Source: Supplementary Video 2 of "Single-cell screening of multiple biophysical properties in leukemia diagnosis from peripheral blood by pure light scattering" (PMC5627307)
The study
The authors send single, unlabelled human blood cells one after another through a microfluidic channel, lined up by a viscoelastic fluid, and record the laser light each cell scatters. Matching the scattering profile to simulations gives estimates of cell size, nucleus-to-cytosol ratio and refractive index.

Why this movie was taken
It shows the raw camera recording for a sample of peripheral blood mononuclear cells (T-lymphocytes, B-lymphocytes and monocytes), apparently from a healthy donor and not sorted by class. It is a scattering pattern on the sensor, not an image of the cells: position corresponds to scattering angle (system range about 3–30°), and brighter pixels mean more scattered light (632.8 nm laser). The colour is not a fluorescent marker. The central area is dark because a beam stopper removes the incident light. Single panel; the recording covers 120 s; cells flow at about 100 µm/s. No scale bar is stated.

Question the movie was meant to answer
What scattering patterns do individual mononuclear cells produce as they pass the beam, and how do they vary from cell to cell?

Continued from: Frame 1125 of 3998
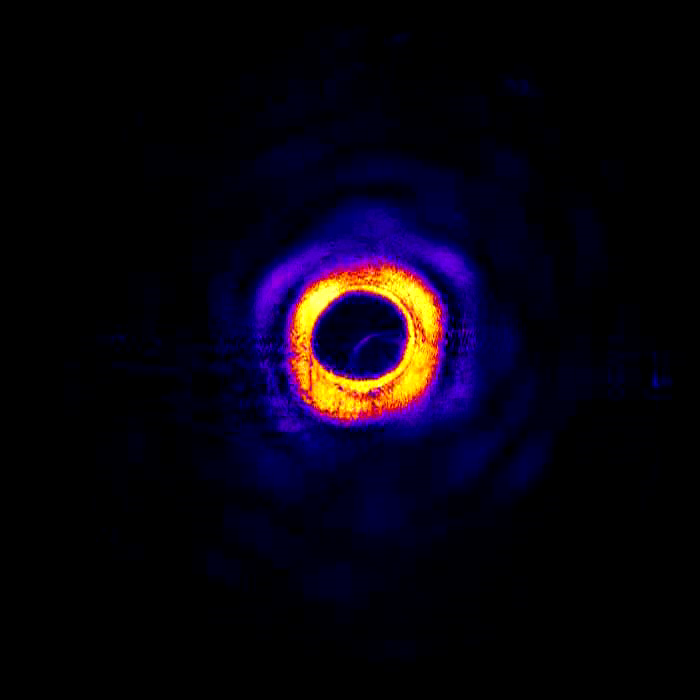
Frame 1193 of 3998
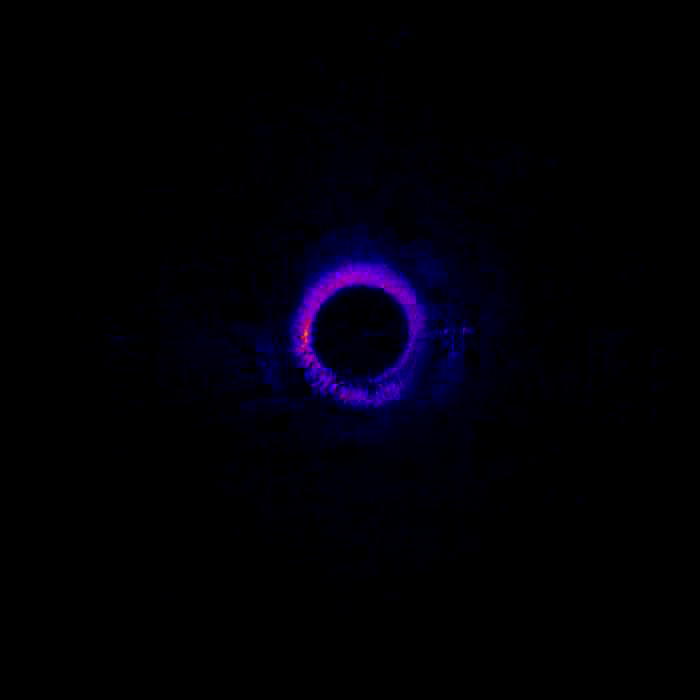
A new cell, probably mononuclear, has crossed the beam and is now leaving it. It scattered strongly at about 35.5 s, roughly 170 µm behind the previous cell, which had faded to a weak halo by 34.1 s and left the beam near baseline from 34.5 to 35.1 s.

The new cell's forward lobe is rounder and slightly narrower despite probable saturation, and several rings lie at wider angles. This suggests a slightly larger cell with a more nearly spherical outline, though size needs fitting and class remains open. Its bright first side band is uneven, perhaps because of an eccentric nucleus or internal granules. The band is strongest on a different side than in the previous cell, which weakens fixed illumination or stop misalignment as the sole cause and favours differences in cell structure, orientation or position.

By 35.8 s only a dim, narrow rim remains, after about 35 µm of travel. Its narrowness fits the same cell leaving the brighter core, although a close follower is possible.

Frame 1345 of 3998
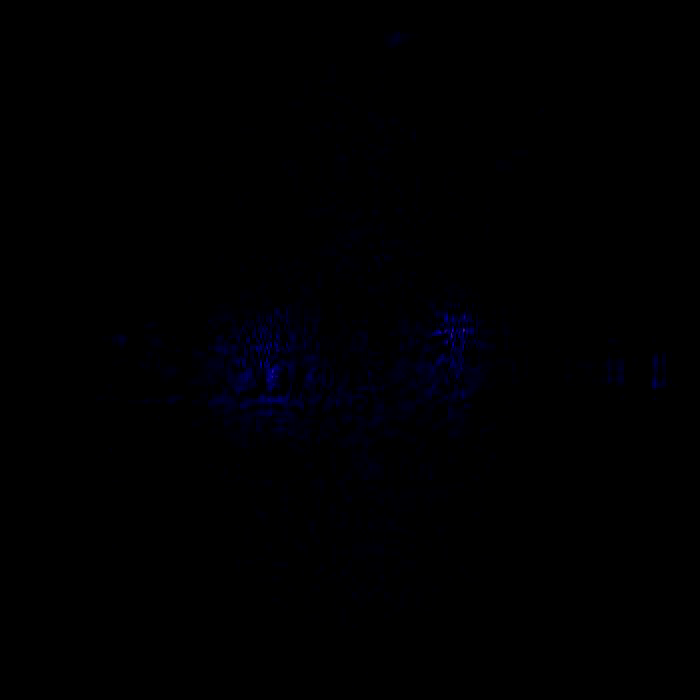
The channel has returned to baseline after a close train of scatterers. The previous cell was gone by 35.9 s, leaving only diffuse background to 36.6 s. At 37.8–38.0 s, dim light was cut by regular, almost black parallel fringes, so two bodies of similar effective strength were probably interfering. Their steady spacing and oblique tilt put the two about 17 µm apart, roughly two cell diameters, and travelling together. They may be cells at the beam's edge or weaker particles such as platelets.

Fringes had gone by 38.2 s, when a halo persisted. A broad, smooth lobe at about 38.5 s then came from a further scatterer. It was followed by a strong, probably mononuclear cell with a rounded lobe and clear rings, brightest near 38.9 s.

That cell had dimmed by 39.1 s; by 39.3 s the light rose again with different outer arcs, and the pattern jumped back to where entering cells begin. A second cell, with different contents or shape, therefore probably followed about 40 µm behind. It kept its own rings while fading at 39.5 s and was gone by 39.9 s.

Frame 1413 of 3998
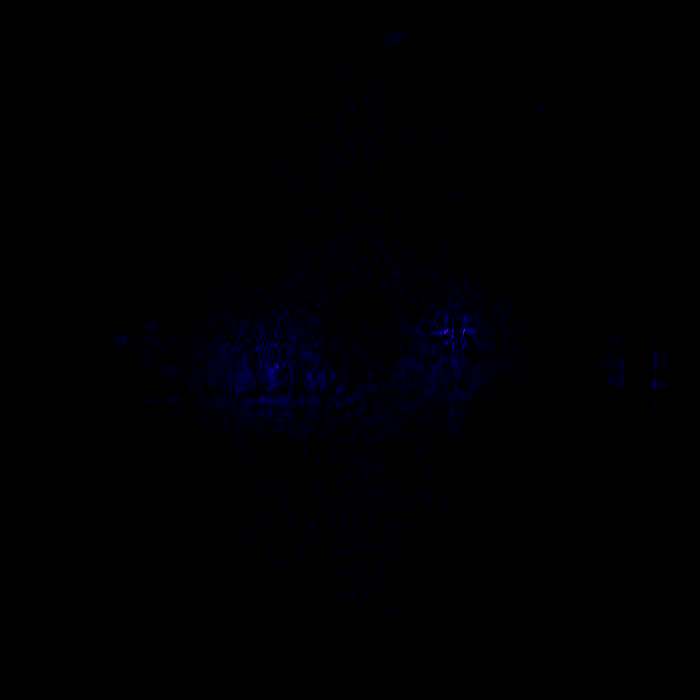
No strongly scattering mononuclear cell appears in the beam between about 40.4 and 42.4 s, roughly 200 µm of flow and among the longer gaps so far. A cell crossing quickly between samples could still have been missed. This again fits a fluid that centres cells without spacing them evenly.

Weak, ringless signals interrupt the gap. At 40.7 s a grainy halo outlines the stop and stays at fairly narrow angles, fading by 41.2 s; a cell grazing the beam's edge or an off-centre particle could produce it. At 41.4 s, and more strongly at 42.2 s, a diffuse glow reaches much wider angles without outlining the stop, and each fades within about 0.2 s. The fixed stray-light patches brighten with it, and so does the region the stop should shade. Light scattered by one small body would leave that shade dark, so a background or illumination change is more likely than a platelet. The slight glow now is within the usual baseline flicker and does not establish a new arrival.

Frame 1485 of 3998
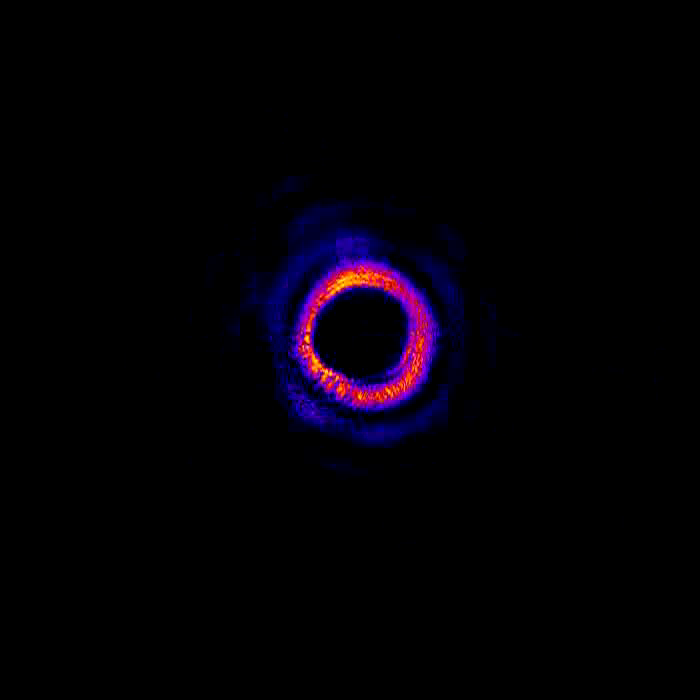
A single, probably mononuclear cell that scatters like a nearly spherical body is now leaving the beam. It gave a dim rim around the stop at about 44.1 s, peaked near 44.3 s with a saturated lobe and several rings, and has weakened strongly by 44.5 s, all within about 40 µm of travel.

The lobe forms an almost unbroken ring, followed by a clear dark gap and a weak, fairly continuous side band. This points to a rounded outline without the strong asymmetry of the 4.6 and 31.0 s cells, so a concentric-sphere fit should suit it reasonably well. At the peak, regularly spaced dark gaps fit a nearly uniform sphere of about 8 µm, scaled against beads of known size, though the nucleus makes this approximate. The outer arcs were patchier than the lobe, and in one sector grainy light partly fills the gap; an off-centre nucleus that is not rotating, or fixed stray light, could explain these. Class remains open.

No strong scatterer appeared beforehand, so the gap since the last cell's main signal reached about 450 µm of flow. The faint wide glows at 42.7 and 43.5 s match baseline flicker.

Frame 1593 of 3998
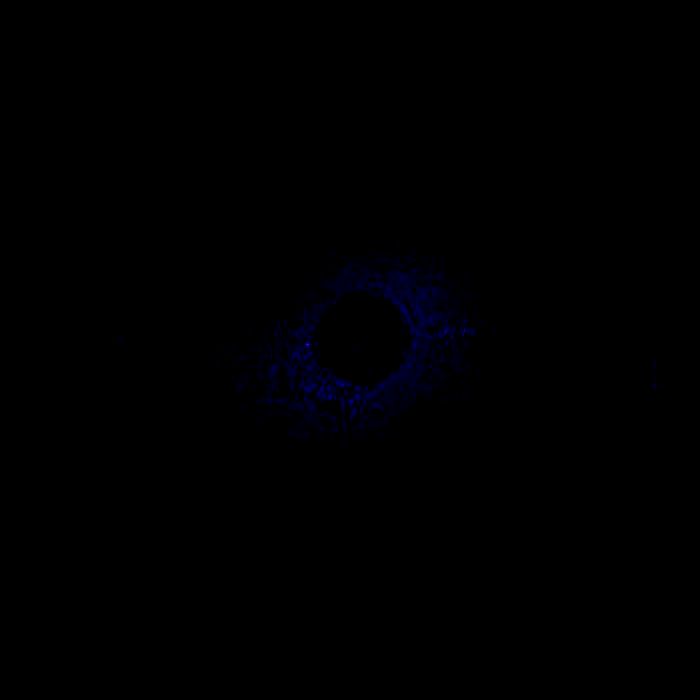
A second mononuclear cell followed the rounded one, and the channel then emptied. The rounded cell was gone by 44.8 s and the beam was almost empty for about 0.2 s. A thin rim at 45.0 s then grew into a new lobe, brightest near 45.2 s and gone by 45.6 s, so the two cells were about 85 µm apart. The second cell's lobe hugged the stop more tightly, and its outer light was weaker and broken into separate patches instead of a continuous side band. It could be a larger cell with less evenly arranged contents, or one of lower optical contrast, but without several clear rings its size and class stay open.

From 45.6 s the beam was empty, and only stray light flickered through 47.5 s. Now a weak, grainy, ringless halo outlines the stop, as at 33.2 and 40.7 s. Neither of those halos grew into a strong cell, so this one is probably another weak scatterer, such as a platelet or debris, though a cell reaching the beam's edge remains possible.

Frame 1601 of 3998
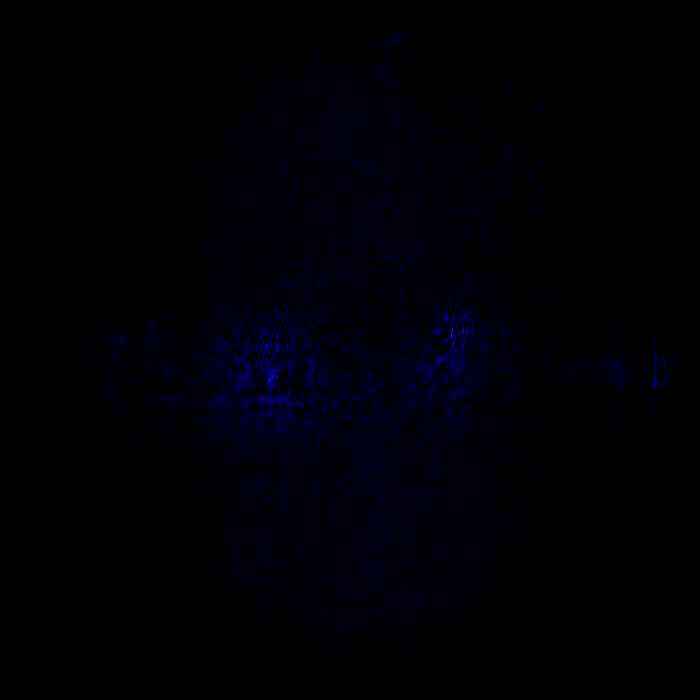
No cell has followed the halo into the bright core, so it was probably not the leading edge of a strongly scattering mononuclear cell. The halo was absent at 47.5 s, clear by 47.7 s and reduced to a faint broken outline of the stop by 47.9 s, so it lasted roughly 0.2–0.4 s, or 20–40 µm of travel. That is about as long as a strongly scattering cell takes to cross, which fits a weak scatterer such as a platelet or debris, or a cell grazing the beam's edge. A brief background change is less likely, because the halo outlined the stop and left its shade dark.

At about 48.0 s a very faint, ringless glow has appeared abruptly, reaching wide angles without outlining the stop, while the familiar stray-light patches on either side are brighter. Faint texture also extends into the region the stop should shade. Background variation is therefore more likely than a cell, as for the similar glows at 41.4 and 42.2 s.

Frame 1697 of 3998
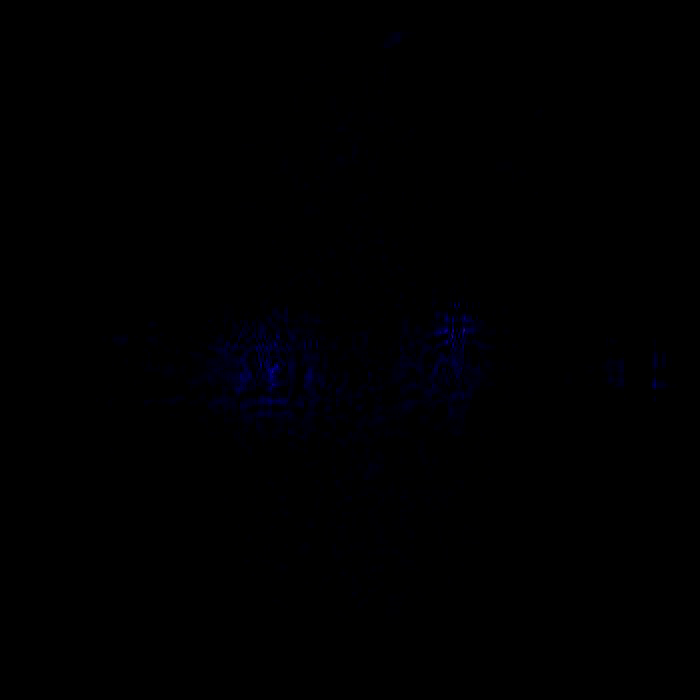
No mononuclear cell appears in the beam between about 48.0 and 50.9 s. With the empty stretch since 45.6 s, that makes about 530 µm of flow without a clear strong scatterer, the longest gap so far, although a cell crossing quickly between samples could have been missed. Cells therefore probably arrive here sparsely and irregularly, as expected for a dilute suspension that is focused sideways but not spaced along the flow.

The wide glow at 48.0 s persisted to 48.3 s and had gone by 48.5 s, leaving at most a trace of grainy light around the stop. A fainter brightening appeared near 50.2–50.6 s and had nearly faded by 50.9 s. The fixed stray-light patches rose with the glow and no rings developed. This recurrence strengthens the reading of fluctuating illumination or background rather than platelets. The authors' bead recording shows much weaker wide glow between beads, so material in the blood preparation, out of focus or off the centreline, could still contribute.

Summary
A viscoelastic fluid carries unlabelled blood mononuclear cells through a laser. Each cell's cytosol and denser nucleus diffract the light, mostly forward, so a passing cell briefly surrounds the beam stop with a lobe and, often, weaker rings. My notes run to 50.9 s; the rest was checked more coarsely and shows the same kinds of passage.

The empty channel gave only stray light (0 s). The first clear cell crossed at about 2.3–2.7 s. A smooth ringless scatterer (3.6 s) and a three-sectored one (4.6 s) followed, then two close cells at 6.7 and 7.4 s. An irregular object, perhaps a clump or debris, broke the light into grains at 8.2–8.4 s. A probable touching pair crossed at 10.6 s and a wider, dimmer pair at 37.8–38.0 s. Cells at 7.4, 12.6, 13.5, 21.5 and 24.4 s carried finer fringes. Between them came apparently single cells, some squared and patchy (31.0 s), others rounder (44.3 s).

Most signals rose or fell within 20–45 µm of travel at the stated speed. No clear strong scatterer appeared from 45.6 to 50.9 s. Arrival was irregular: the flow centres cells without spacing them.

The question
The movie answers this partly. Single cells typically produce a strong forward lobe, dark gaps and weaker side bands, though some scatterers show no rings. They vary in brightness, ring spacing and, markedly, symmetry, whereas single beads in the authors' bead recording give nearly circular rings. Frame 809 shows a squared lobe with broken side bands; the 44.3–44.5 s cell (frame 1485) was nearly circular. Frame 353 shows fringes from a probable touching pair, which should be kept out of single-cell analysis, while frames 1, 1345 and 1697 show the baseline.

Scaled against beads of known size, the dark gaps of the clearer cells suggest bodies of roughly 5.5–8 µm, the first cell being the smallest. This treats each cell as a uniform sphere, so it is approximate; mature lymphocytes average about 7.5 µm [PMC10521707]. Nuclear proportion and refractive index cannot be read by eye, and no cell can be assigned as lymphocyte or monocyte.

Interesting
First, some cells scattered asymmetrically. The 4.6 and 31.0 s cells kept their bright sectors in place over 20–40 µm of travel, so they did not visibly tumble. The 24.3 s cell changed from squared to rounder during its crossing and may have turned. I am fairly sure of the asymmetry and unsure of its cause: an indented nucleus, a deformed body or touching cells. Imaging nuclei with a DNA dye alongside scattering, in sorted CD14-positive monocytes and lymphocytes, would test this.

Second, paired scatterers recurred. The 10.6 s pair lay about 8–10 µm apart, centre to centre, so it was probably touching; others indicate companions 17–46 µm away. Fringe spacing stayed constant within each passage but differed between passages, which favours travelling companions over fixed reflections. At 100 µm/s several companions should have crossed within 0.2–0.5 s but did not. The companions may be weak, or the cells may move nearer 40 µm/s, which would fit the next arrivals after 12.6, 13.5 and 24.4 s. Full-rate tracking would settle this. Comparing pair frequency across dilutions, with and without EDTA, would separate adhesion from chance; viscoelastic flow itself can draw particles into contact [PMC9796797].

Third, smooth, ringless scatterers crossed at about 3.6, 14.0 and 33.2 s and again later, including one near 105 s that took about 3 s and so was probably slow and off-centre. They could be platelets, debris, damaged cells or off-centre cells; confidence is low. The diffuse wide glows are different: they also brighten the stop's shade and are probably background. CD41 labelling, platelet depletion and a cell-free fluid control would test this.

